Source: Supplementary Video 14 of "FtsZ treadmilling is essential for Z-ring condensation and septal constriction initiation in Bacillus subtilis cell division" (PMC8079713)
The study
The authors film the cytoskeletal protein FtsZ, which forms a ring (Z-ring) at the division site of this rod-shaped bacterium. They add inhibitors by microfluidics to ask what FtsZ treadmilling does at different stages of division.

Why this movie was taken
It is a comparison for experiments with the FtsZ inhibitor PC190723. Here the drug is penicillin G (PenG), which blocks cell wall synthesis by binding the transpeptidation sites of the synthases. Cells lie flat in a microfluidic device with medium flowing throughout. The single grey channel is most likely FtsZ-GFP (strain SH130, expressed from the native locus), in rich medium at 37 °C; strain and medium are inferred from the text. Brightness reports FtsZ: bands across cells are Z-rings, and the fainter signal is in the cytoplasm. One panel, about 1 frame per min; the clock (read as h:min) runs from -00:33 to 00:58, with negative times before treatment. A "+PenG" label marks treatment. Scale bar 5 µm.

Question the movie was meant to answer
What happens to Z-rings and their constriction after penicillin G is added, compared with before?

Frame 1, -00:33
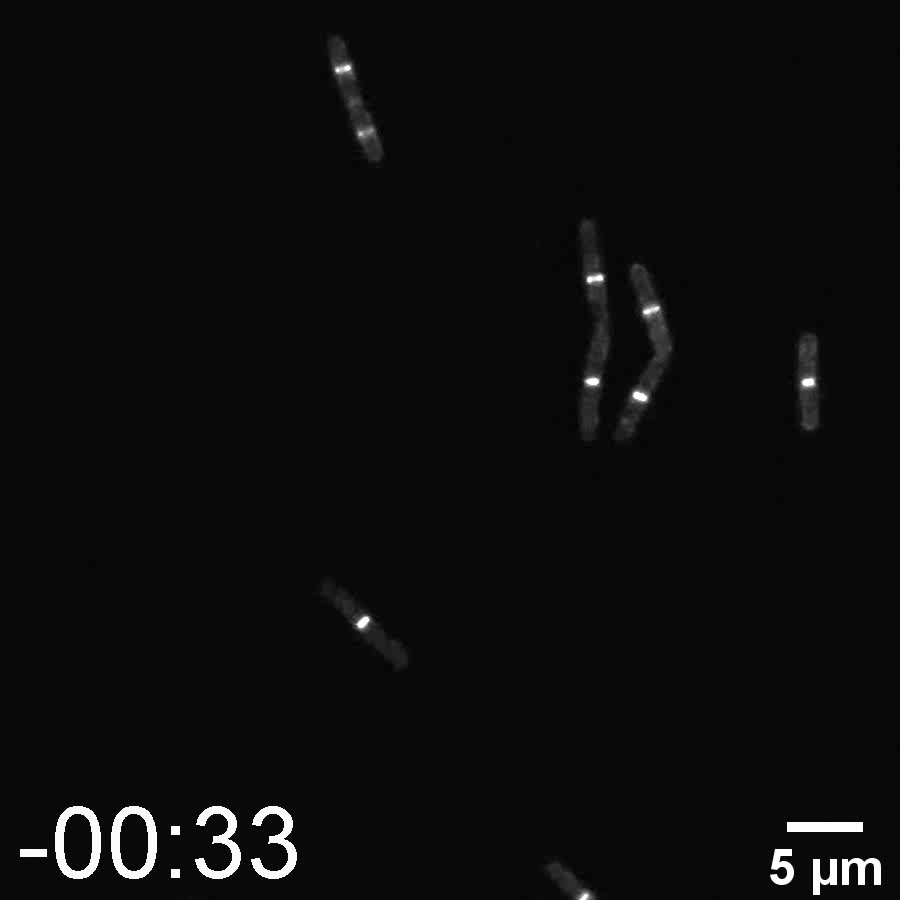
Before treatment, these *Bacillus subtilis* cells are preparing to divide or are already dividing. FtsZ, a tubulin-like GTPase, polymerises at midcell into short membrane-bound filaments that treadmill around the circumference and condense into a Z-ring. The ring recruits the divisome, including the synthases that polymerise and crosslink septal peptidoglycan. As the septum grows inward the ring shrinks with it, and FtsZ finally disperses for reuse.

Each fully visible rod or pair carries bright FtsZ bands over a dim cytoplasmic pool. The three longest bodies have two rings each, and the faint or bent region between them is probably a finished septum holding two sister cells end to end, as is common in this species; no membrane marker confirms it. Each ring would then sit near the middle of its own cell. The stages appear mixed: some bands span the full cell width, with brighter edges where a ring is seen side-on, whereas others are shorter and more intense, as if FtsZ were concentrated on a closing septum. One frame cannot prove constriction.

Penicillin G will block transpeptidation while leaving FtsZ itself untargeted. The test is whether rings stay assembled, and whether they keep narrowing, once septal wall synthesis fails. The coming half hour supplies the untreated baseline.

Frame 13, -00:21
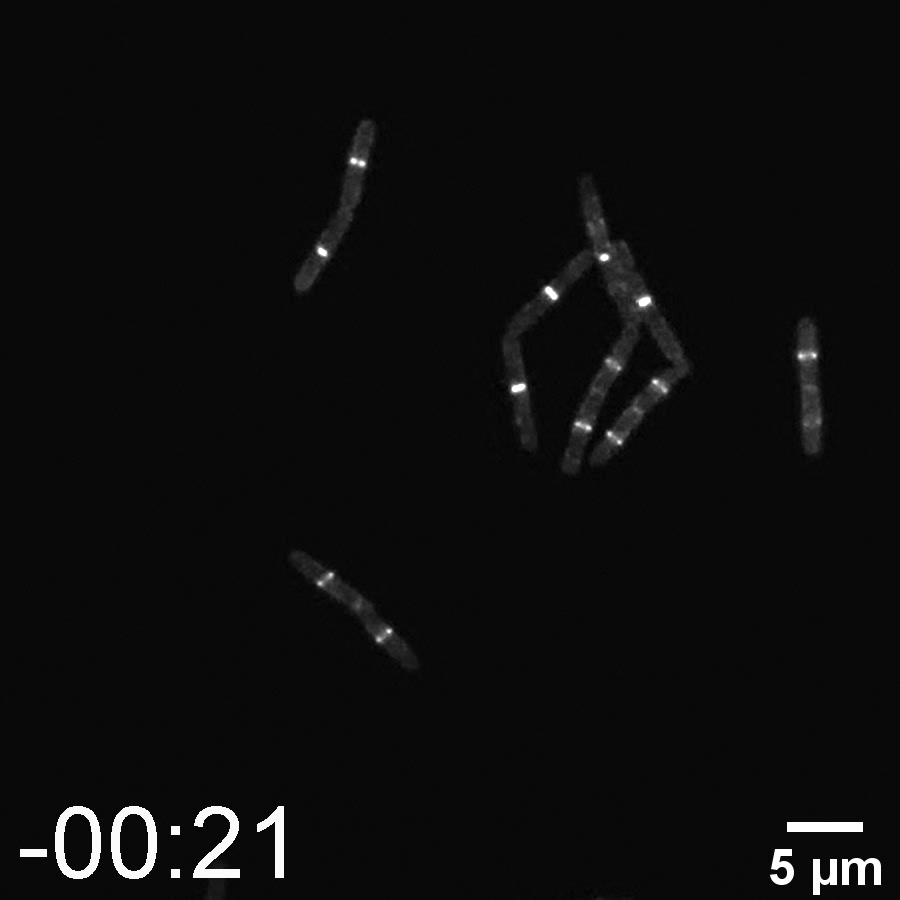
Before any drug, septation is running to completion and FtsZ is being recycled into the next round. In four cells (the lone rod at lower left, the isolated rod at right, and the lower sister in each original central chain), the compact midcell ring gives way within about 2-4 min to a faint remnant flanked by new bands, the future division sites of the two daughters. FtsZ subunits released from the closing ring probably feed these new bands, which start dim and sharpen into full-width rings with bright edges; in the right-hand rod one strengthens before the other.

Younger rings mature too: in the chain that joined the cluster early on, both become shorter and more intense, consistent with constriction. Sisters finishing at different times supports the earlier two-cell reading of the chains. Growth continues alongside, with the right-hand rod lengthening from about 6.5 to 9 µm, so wall synthesis is active at both sidewall and, probably, septum.

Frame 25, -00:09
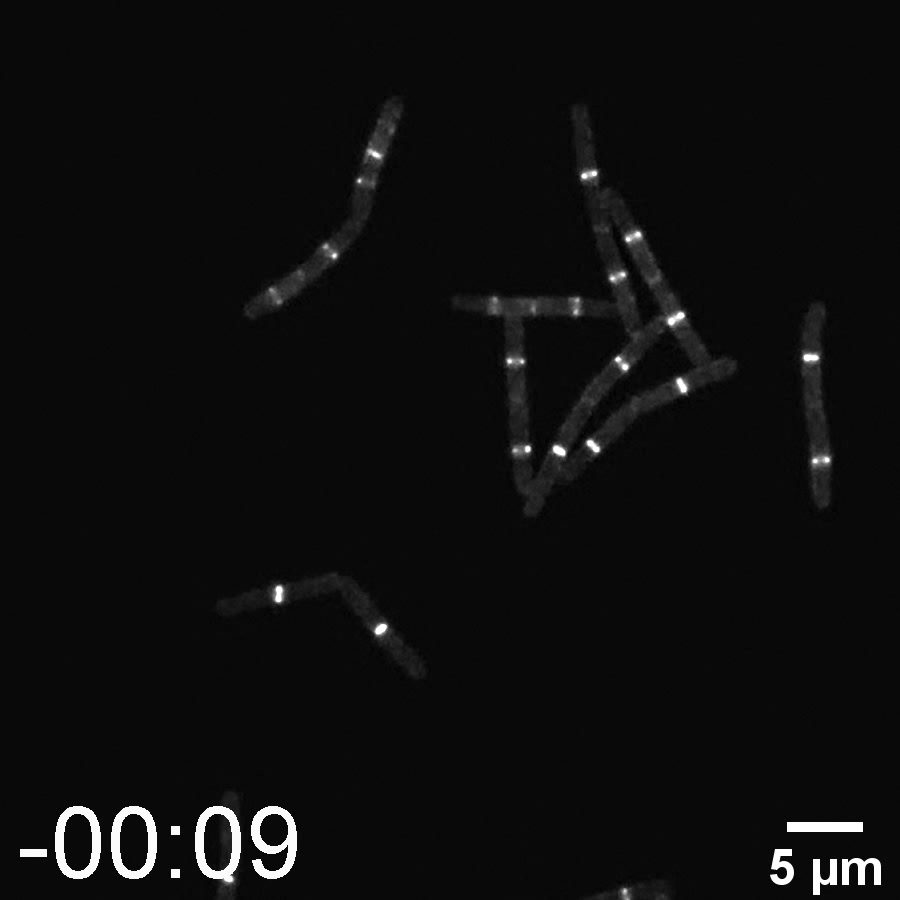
The untreated cycle keeps turning, so the baseline is robust: rings constrict, close and hand FtsZ on to the next pair of sites. Five more cells do this: both sisters of the left-hand cluster chain, the upper sister of the two central chains, and the lower sister of the upper-left chain. In each, the compact ring fades to a faint midcell remnant flanked by new bands; the upper-left chain's other sister is just starting, with a new band beside its weakening ring.

The next generation is already maturing. Rings that were faint, full-width bands at -00:21 become shorter and brighter in the lower-left pair and the lower central cells, consistent with FtsZ condensing and then constricting over roughly 10 min.

In the left-hand chain the sisters hinge apart until their ends slide past each other, confirming that a finished septum lay at the bend; autolysins probably split it. The right-hand rod grows from about 9 to 13.5 µm, roughly a 20 min doubling time, so wall synthesis is vigorous.

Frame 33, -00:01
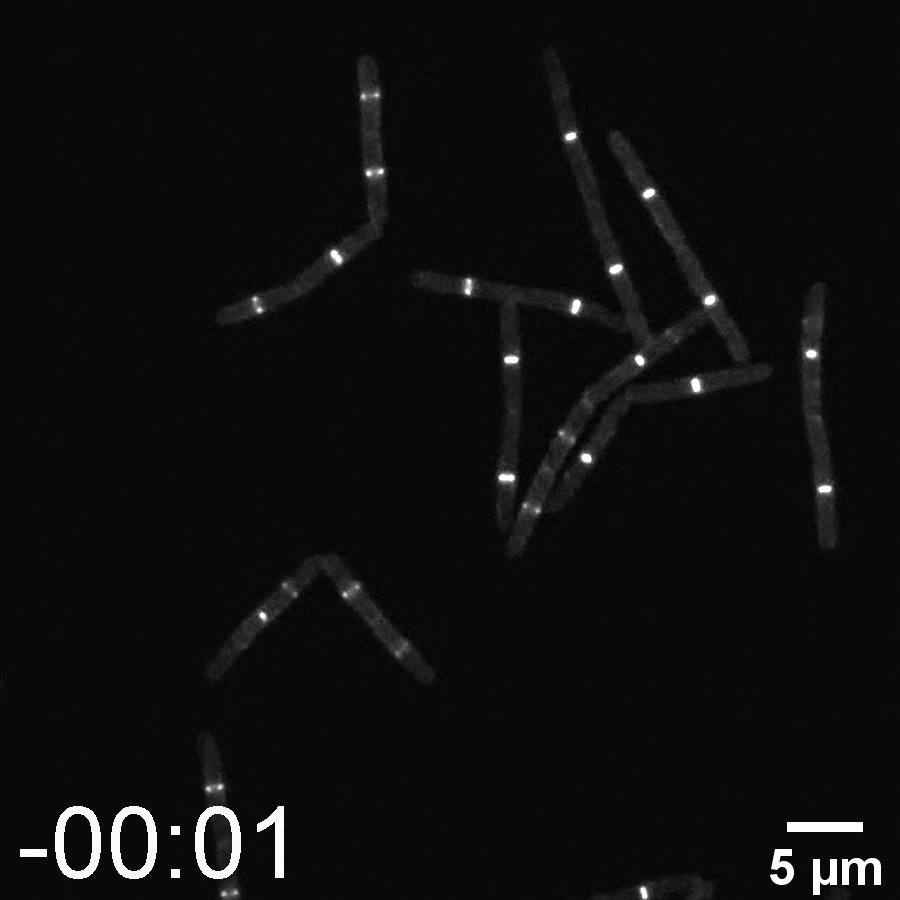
Just before the drug arrives, FtsZ is completing another round of ring turnover on the same schedule. In the right-hand sister of the lower-left pair, and the lower sister of one central chain, the compact ring vanishes between about -00:04 and -00:02 and two dim bands appear at the daughters' division sites. Their partners lag slightly: each keeps a small, bright ring while one new band is emerging. The sister just starting in the upper-left chain has completed this hand-over, and its two bands are now sharp rings. The lower-left ring that has just gone lasted about 24 min from faint band to dispersal, close to one mass doubling (about 22 min for the right-hand rod), so each generation makes one ring.

Elsewhere rings condense and shorten, from about 1.1 to 0.7-0.9 µm across the cell in several cluster cells and the right-hand rod, which grows from about 13.5 to 17.5 µm. Penicillin will therefore meet nascent, mature and nearly closed rings together. Those that would normally disappear within minutes will give the most immediate test of whether late septation still needs transpeptidation.

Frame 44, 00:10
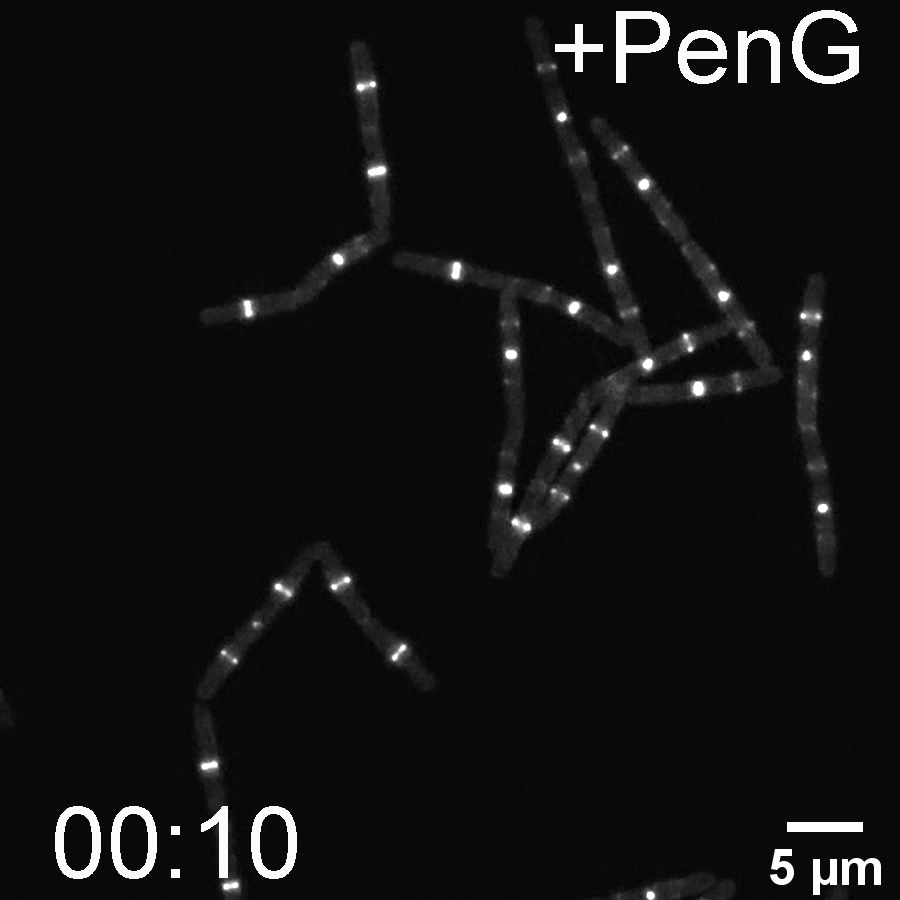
Penicillin has uncoupled ring turnover: FtsZ still assembles at the next division sites, but late rings no longer clear on schedule. In the right-hand rod's upper sister, a new band is clear by about 00:02, yet the compact ring beside it is still bright at 00:10; before treatment this hand-over took 2-4 min. Compact rings also persist beside new bands across the central cluster. In the two most advanced cells the ring dims within a minute or so, but a small focus remains.

Septal closure has probably stalled because new peptidoglycan cannot be crosslinked, leaving FtsZ on a narrow, unfinished septum; in other *B. subtilis* experiments penicillin G abolishes the processive movement of the septal transpeptidase PBP2B (PMC10994842). Some rings still shorten in the first few minutes, including the right-hand rod's lower ring (about 0.87 to 0.75 µm), perhaps before inhibition is complete. Younger rings in the lower-left pair brighten but stay full-width, so FtsZ condensation continues without obvious constriction.

Elongation slows at once: this rod grows only from about 17.5 to 20.0 µm in 11 min, less than half its rate just before treatment, consistent with impaired sidewall synthesis.

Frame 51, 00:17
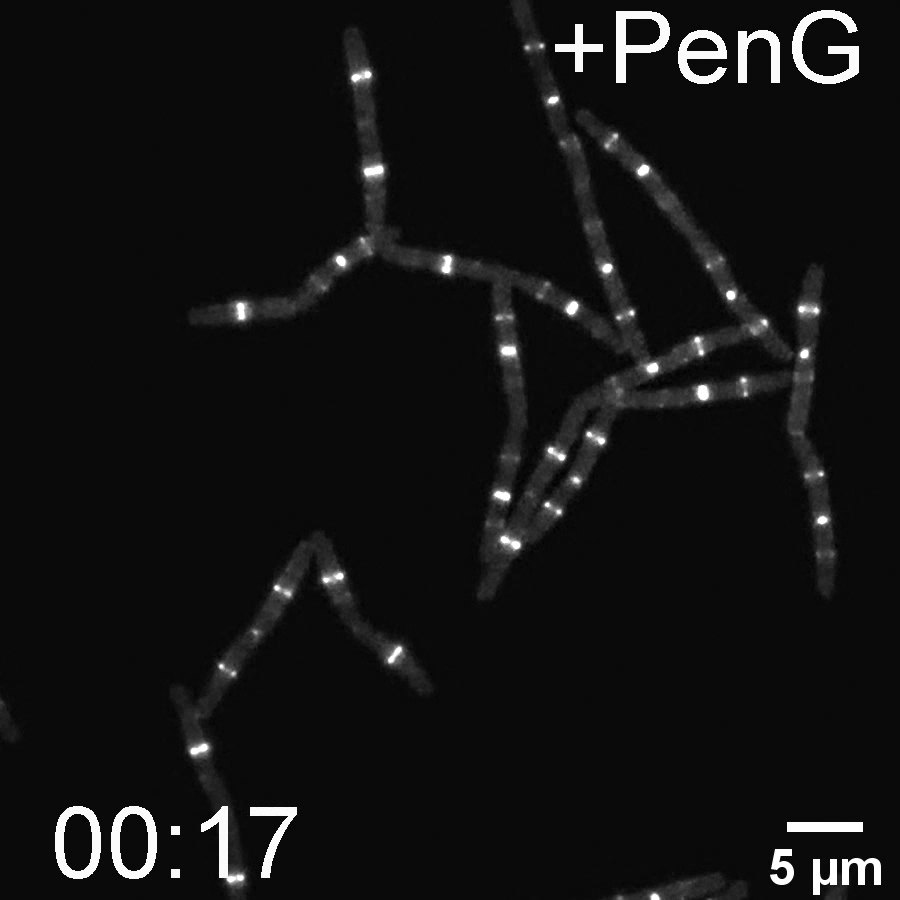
Penicillin now holds septation almost stationary while FtsZ keeps building rings for the next divisions. The compact rings that should have dispersed within minutes persist. In the right-hand rod's lower sister, new bands sharpen on both sides of a still-bright old ring, and the left-hand cluster chain shows the same three-band pattern. FtsZ assembly and site selection therefore do not wait for the previous ring to disperse.

A few old rings do dim, notably in the rod's upper sister, probably as subunits slowly shift to the new bands. Others look slightly broader by 00:17, as in the lower central cell, but a tilted, loosening or very bright ring could explain that. Full-width rings in the lower-left pair and upper-left chain stay about 1.2 µm across, consistent with constriction needing septal crosslinking. Penicillin-sensitive PBP2B and PBP3 can both support it in this species (PMC5656894), so a block there would hit either.

Elongation continues slowly: the right-hand rod grows from about 20 to 22 µm in 7 min, well below its pre-drug rate. FtsZ signal meanwhile rises in cytoplasm and rings together, as if the cell keeps making FtsZ faster than its envelope expands. Sidewall synthesis is impaired rather than abolished, and no lysis is visible.

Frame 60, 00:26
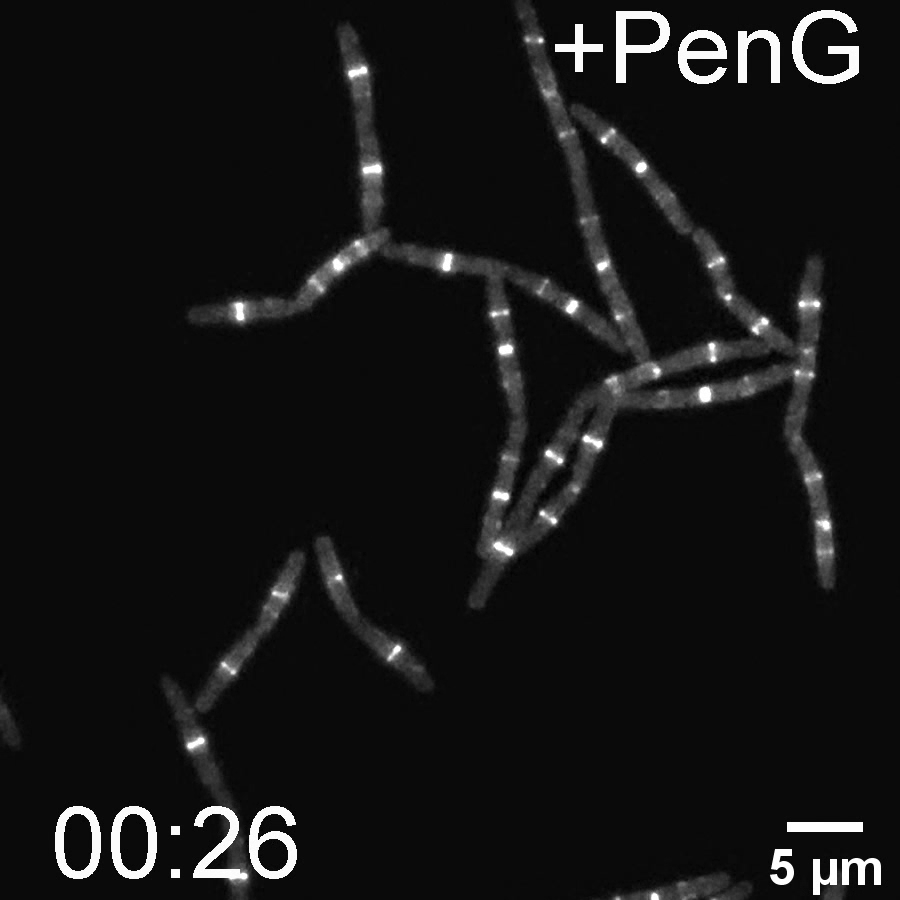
Penicillin has now stopped elongation, and the first cell abruptly shrinks. The right-hand rod creeps from about 22.2 to 23.2 µm by 00:24; then, between 00:25 and 00:26, its lower sister shortens by about 1 µm while the upper sister keeps its length. The shrunken sister's cytoplasm brightens by about a third in the same minute, on both sides of its old ring but not beyond the bend. It probably lost turgor and water through a failing wall or membrane, although neither is measured.

In the upper sister FtsZ completes a slow hand-over: the old compact ring fades while a band beyond it sharpens into a full-width ring, taking over 20 min instead of 2-4. The old ring of the topmost central cell dims too. Full-width rings in the upper-left and left-hand chains barely change, so a stalled divisome can retain FtsZ. In the right-hand cell of the lower-left pair, one ring shrinks to a dimmer, off-centre focus, suggesting partial disassembly more than constriction.

Released subunits cannot explain all the brighter cytoplasm: the rod's lower sister roughly doubles its total FtsZ signal from 00:00 to 00:25 while growing by only a third in area. FtsZ synthesis probably continues, though display scaling could contribute.

Sisters also part at the lower-left apex and in the upper-right chain. Autolysins probably split septa completed earlier.

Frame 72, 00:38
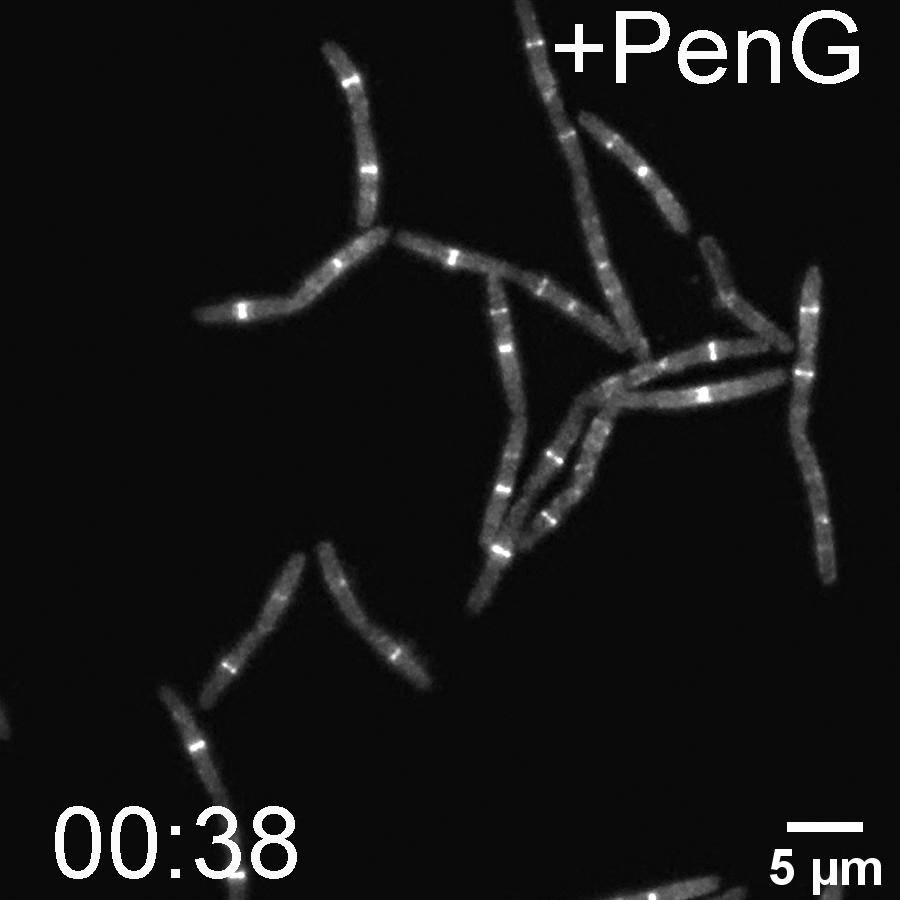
Prolonged penicillin now causes broader cell failure: young FtsZ rings dissolve, cells shrink one by one in sudden steps and one pair probably lyses. In the right-hand rod's lower sister, which collapsed at 00:26, both flanking bands dissolve by about 00:28 while the old central ring survives, though dimmer; the left-hand chain's three-band cell shows the same pattern. Nascent rings may be less firmly anchored, but age alone does not decide: in the rod's upper sister the old ring disappears and both newer ones remain.

Between 00:36 and 00:37 the outer part of that upper sister shortens by about 0.6 µm and its cytoplasm brightens, but only as far as the old ring's site. That septum had therefore probably sealed, so a nearly closed septum may still finish slowly. Ring spacing also falls suddenly in the upper-left chain at about 00:36. Cells are probably losing turgor as their walls weaken.

In the upper-right chain's lower pair, the remaining rings vanish between 00:34 and 00:36, one half just before the other, while the cytoplasm dims, the body shrinks and FtsZ-bearing material appears outside, with a small blob at the bend between the halves. The pair probably bursts at an unfinished septum. In the lower-left pair's right-hand cell the wall bulges to one side beside the ring from about 00:30. Loss of membrane potential, known to delocalise division proteins in *B. subtilis*, could contribute to ring loss.

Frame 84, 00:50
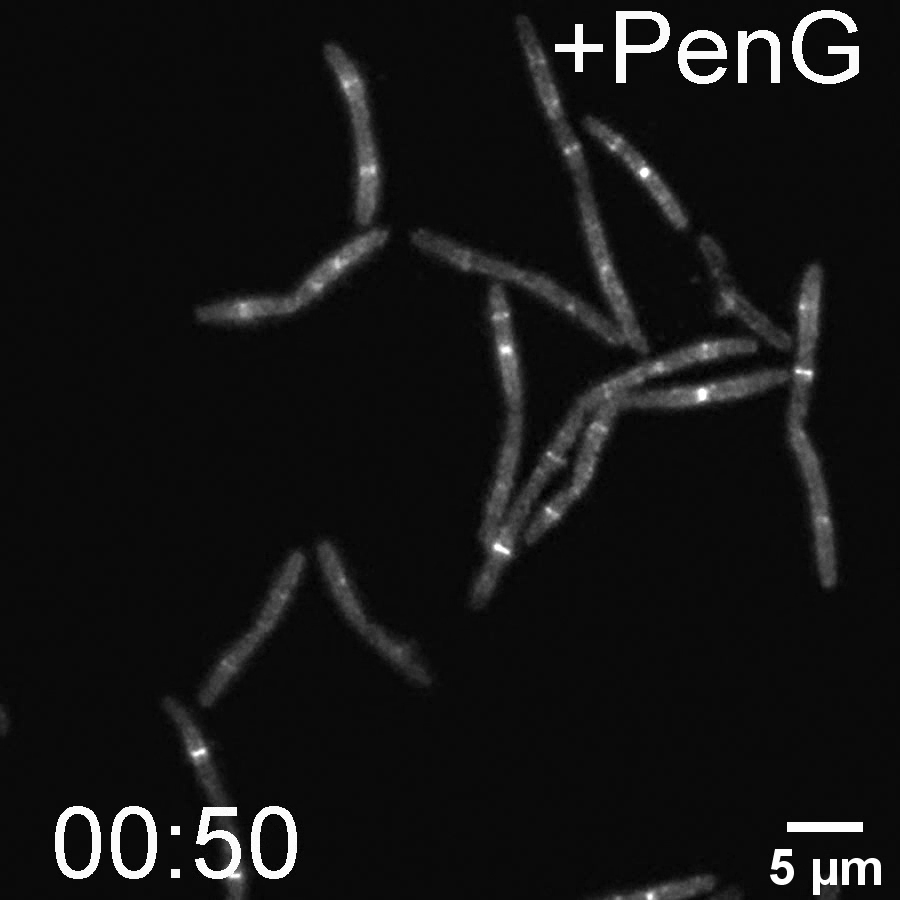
Penicillin is now causing widespread loss of Z-rings, probably because the cells themselves are failing. The full-width rings of the upper-left chain, stable for about half an hour, fade to diffuse bands by 00:50 without clear narrowing, so FtsZ is disassembling rather than constricting. A blocked divisome therefore retains FtsZ only for a time. Loss is staggered between cells and often takes only minutes: the cell extending from the chain junction into the cluster loses its bright ring between 00:44 and 00:46 as its cytoplasm dims and its body shortens, suggesting leakage. Bleaching alone would not spare the bright rings still present in the lower central cell and the right-hand rod's upper sister.

In the right-hand cell of the lower-left pair, the ring beside the existing wall bulge also fades away; autolysins probably outpace crosslinking there. Its partner's ring goes between 00:46 and 00:48. Falling membrane potential or GTP could explain such abrupt losses, but neither is measured here. A non-working divisome may also hold FtsZ less well: in other work Z-rings disassemble after prolonged depletion of FtsW or PBP2B, though over hours (PMC5108771).

